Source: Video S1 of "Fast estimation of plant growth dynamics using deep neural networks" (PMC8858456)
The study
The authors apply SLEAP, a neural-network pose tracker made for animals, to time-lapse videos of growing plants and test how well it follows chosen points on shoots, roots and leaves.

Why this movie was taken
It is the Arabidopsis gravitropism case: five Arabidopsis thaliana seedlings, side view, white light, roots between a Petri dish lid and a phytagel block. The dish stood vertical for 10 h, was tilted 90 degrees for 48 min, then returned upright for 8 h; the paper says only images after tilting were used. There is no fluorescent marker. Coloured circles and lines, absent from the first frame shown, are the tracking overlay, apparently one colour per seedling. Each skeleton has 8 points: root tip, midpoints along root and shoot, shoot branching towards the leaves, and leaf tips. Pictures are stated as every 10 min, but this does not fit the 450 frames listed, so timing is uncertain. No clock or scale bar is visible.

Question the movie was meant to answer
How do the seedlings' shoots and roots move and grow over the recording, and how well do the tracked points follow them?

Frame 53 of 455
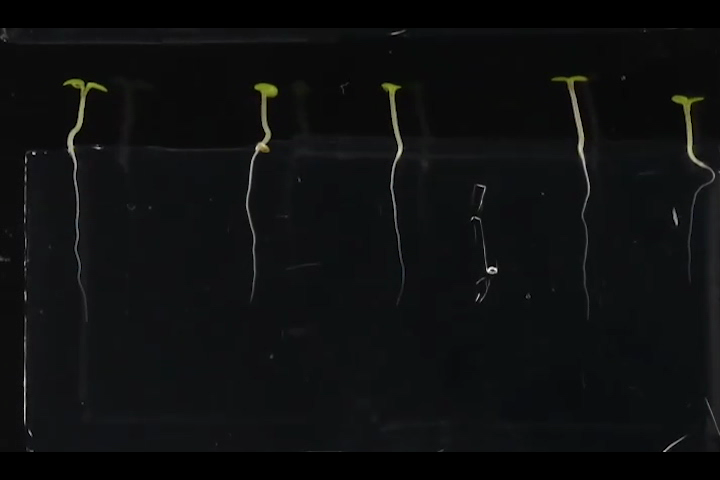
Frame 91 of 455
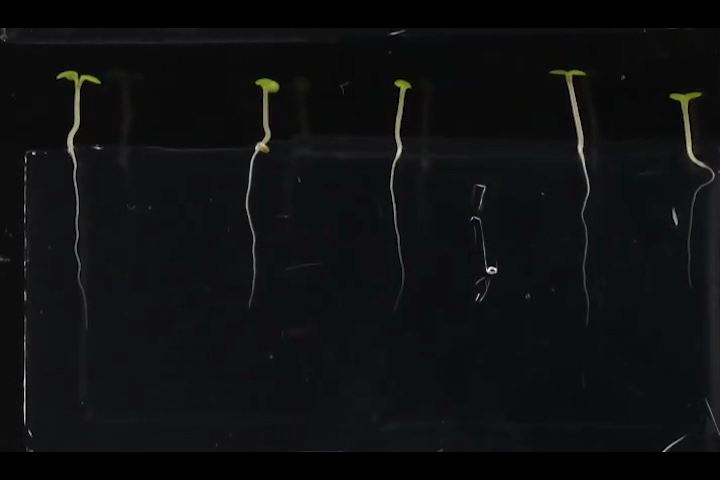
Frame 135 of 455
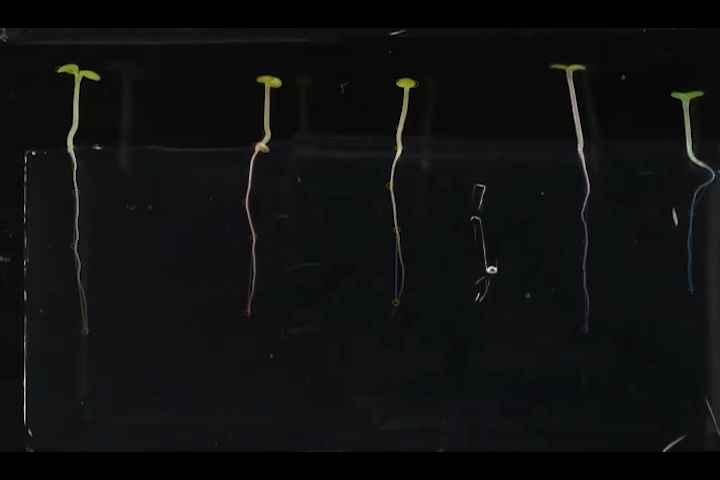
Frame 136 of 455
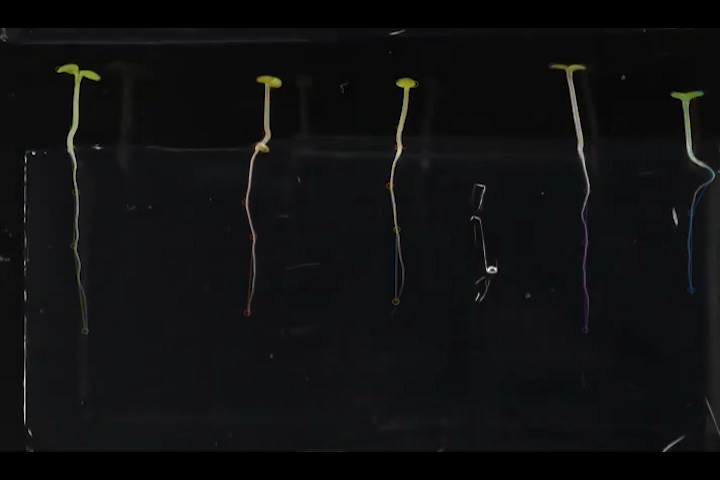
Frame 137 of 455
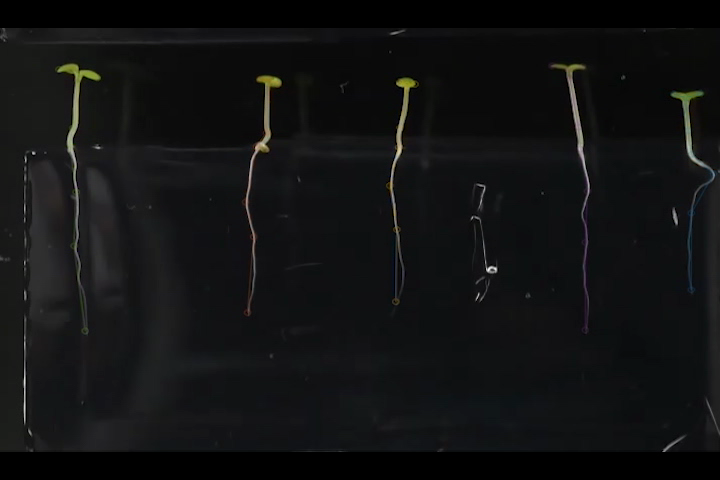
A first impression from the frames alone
The fifth shoot's sway stops and later restarts at a similar spacing, in step with hypocotyl elongation. Seen: the notes place leans toward the fourth seedling near frames 37, 59 and 90, with one small sway before 135. No clear cycle is noted from about 135 to 293. Leans return near 321, 350, 372, 391, 419 and 447. Spacing is roughly 20-30 frames in both active periods, and the quiet period overlaps the time when hypocotyls nearly stop rising. Known: circumnutation needs differential growth. Inference: the oscillator may persist while its visible amplitude depends on elongation rate. This fits better than a sway that first appears once the shoot passes a critical length, because the shorter early shoot already swayed.

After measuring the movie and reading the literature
Seedling stops swaying, then resumes after growth returns
One of five Arabidopsis shoots rocked from side to side, went still while its growth nearly stopped, and rocked again at about the same pace after growth returned, but the other four shoots also grew faster again without a large sway.

Against the claim first: the proposed rule, that visible sway follows elongation rate, fails as stated. All five shoots slowed and then rose faster again, slowest near frames 251-259 in seedlings 1-4 and 217 in seedling 5, fastest again at 304-325. Only seedling 5 restarted a large sway; seedlings 1-4 stayed at 0.07-0.26 px. In seedling 5 itself sway was large while rise was slow (frames 80-115) and absent while it was faster (120-150 and 240-300). The cause of the pause cannot be tested here, as there is no clock, light record or growth treatment.

The observation is sound for that one seedling. Leftward extremes fall at 36, 59 and 89, with a small one at 129; none is detected until 323, followed by 351, 370, 391, 417 and 446. Sway rms drops from 0.83 px to 0.06-0.07 px, equal to the unmoving stem base, and returns to 0.69 px. An artificial 0.1 px sway placed in the pause is recovered, so in-plane sway there is at least about nine times smaller. Spacing is similar but irregular, 23-40 frames before and 19-29 after. Pictures are shown twice. Roots grow through the pause, which argues against a changed frame interval, and the sway fades before the hand reflection at 137-143.

I infer that growth is needed but not sufficient in this seedling, perhaps with a delay, at about 0.5. The main rival, about 0.3, is two separate events: a swing that decays after the tilt, then an independent nutation. Movement toward the camera is also not excluded. A hidden oscillator that keeps running is untested: no residual rhythm was found, and cycle lengths vary too much for a phase test.

The source paper plots the stop and restart in Fig. 5d but, in the passages read, presents it as tropism without remark. Figs 2, 3 and 4 add nothing on sway. The nearest paper opened, PMC7151594, already states that Arabidopsis hypocotyls do not circumnutate at strongly reduced growth rate; PMC5651625 shows that growth and circumnutation can separate in sunflower. What is left is one seedling's stop and restart, lagging growth. The other movies opened do not test it.

A decisive test would be time-stamped two-view imaging of many seedlings while growth is slowed and released.

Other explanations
1. Two separate events, about 0.3: a decaying swing after the tilt (frames 25-130, lengthening cycles) and an independent late nutation. For: early sway follows fast straightening and fades, and had almost gone by 120-150 although rise was then 4.9. Against: nothing against it beyond the similar spacing. Not excluded.
2. Sway turned toward the camera in the pause, about 0.07. One view cannot exclude it; no obvious rhythm in the cotyledon height.
3. Hand disturbance at 137-143, about 0.03: sway had already faded.
4. Tracking, overlay or codec artefact, below 0.03: raw pixels, base control, injection recovered, late sway detected under the same overlay.
5. Changed frame interval, below 0.03: roots keep growing across the pause; the hand's fading in and out suggests the cross-faded clips align within about a frame (inference).
6. Onset beyond a critical length (model in PMC8023405), about 0.04: does not explain early sway of the shorter shoot, but could add to the late one.

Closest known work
Nearest: PMC7151594 (opened). Its introduction says Arabidopsis seedlings show 20-60 min nutations at high growth rate, 1-8 h at low rate, and hypocotyls do not circumnutate at strongly reduced rate (citing Schuster and Engelmann 1997, original not opened), implying a threshold. Same species, organ and relation. Left as new: stop and restart within one seedling, and its mismatch with momentary growth; both rest on n=1.
PMC5651625 (opened): in sunflower seedlings osmotic stress lowers growth and circumnutation, salt lowers growth only; the two can separate.
PMC5875799 (opened): tilted wheat coleoptiles, coupled growth and curvature oscillations; no pause with restart in passages read.
PMC12451244 (opened): Averrhoa nutation lies where growth rate drops; slow amplitude modulation left out of scope.
PMC8023405 (opened): endogenous oscillation plus length-dependent instability.
PMC5140061, PMC9370364 (abstracts only): nutation kinematics; day-night rhythm of sunflower hypocotyl elongation.

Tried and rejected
The faint reflection beside shoot 5 was too dim as an overlay-free tracker. A direct length estimate jumped as overlay markers appeared, giving an impossible -3.2 px/100 frames, so top and cotyledon rise were used. Fixed-window row-fit rates in a check were coarse (seedling 3 showed no late recovery: top 1.45 then 1.38); finer windows in a check show a short recovery around 290-340 in all five. Small oscillations of seedlings 1-4 are mostly near base jitter and are not counted. Absolute period is not given because the stated 10 min, 8 h and 450 frames disagree.

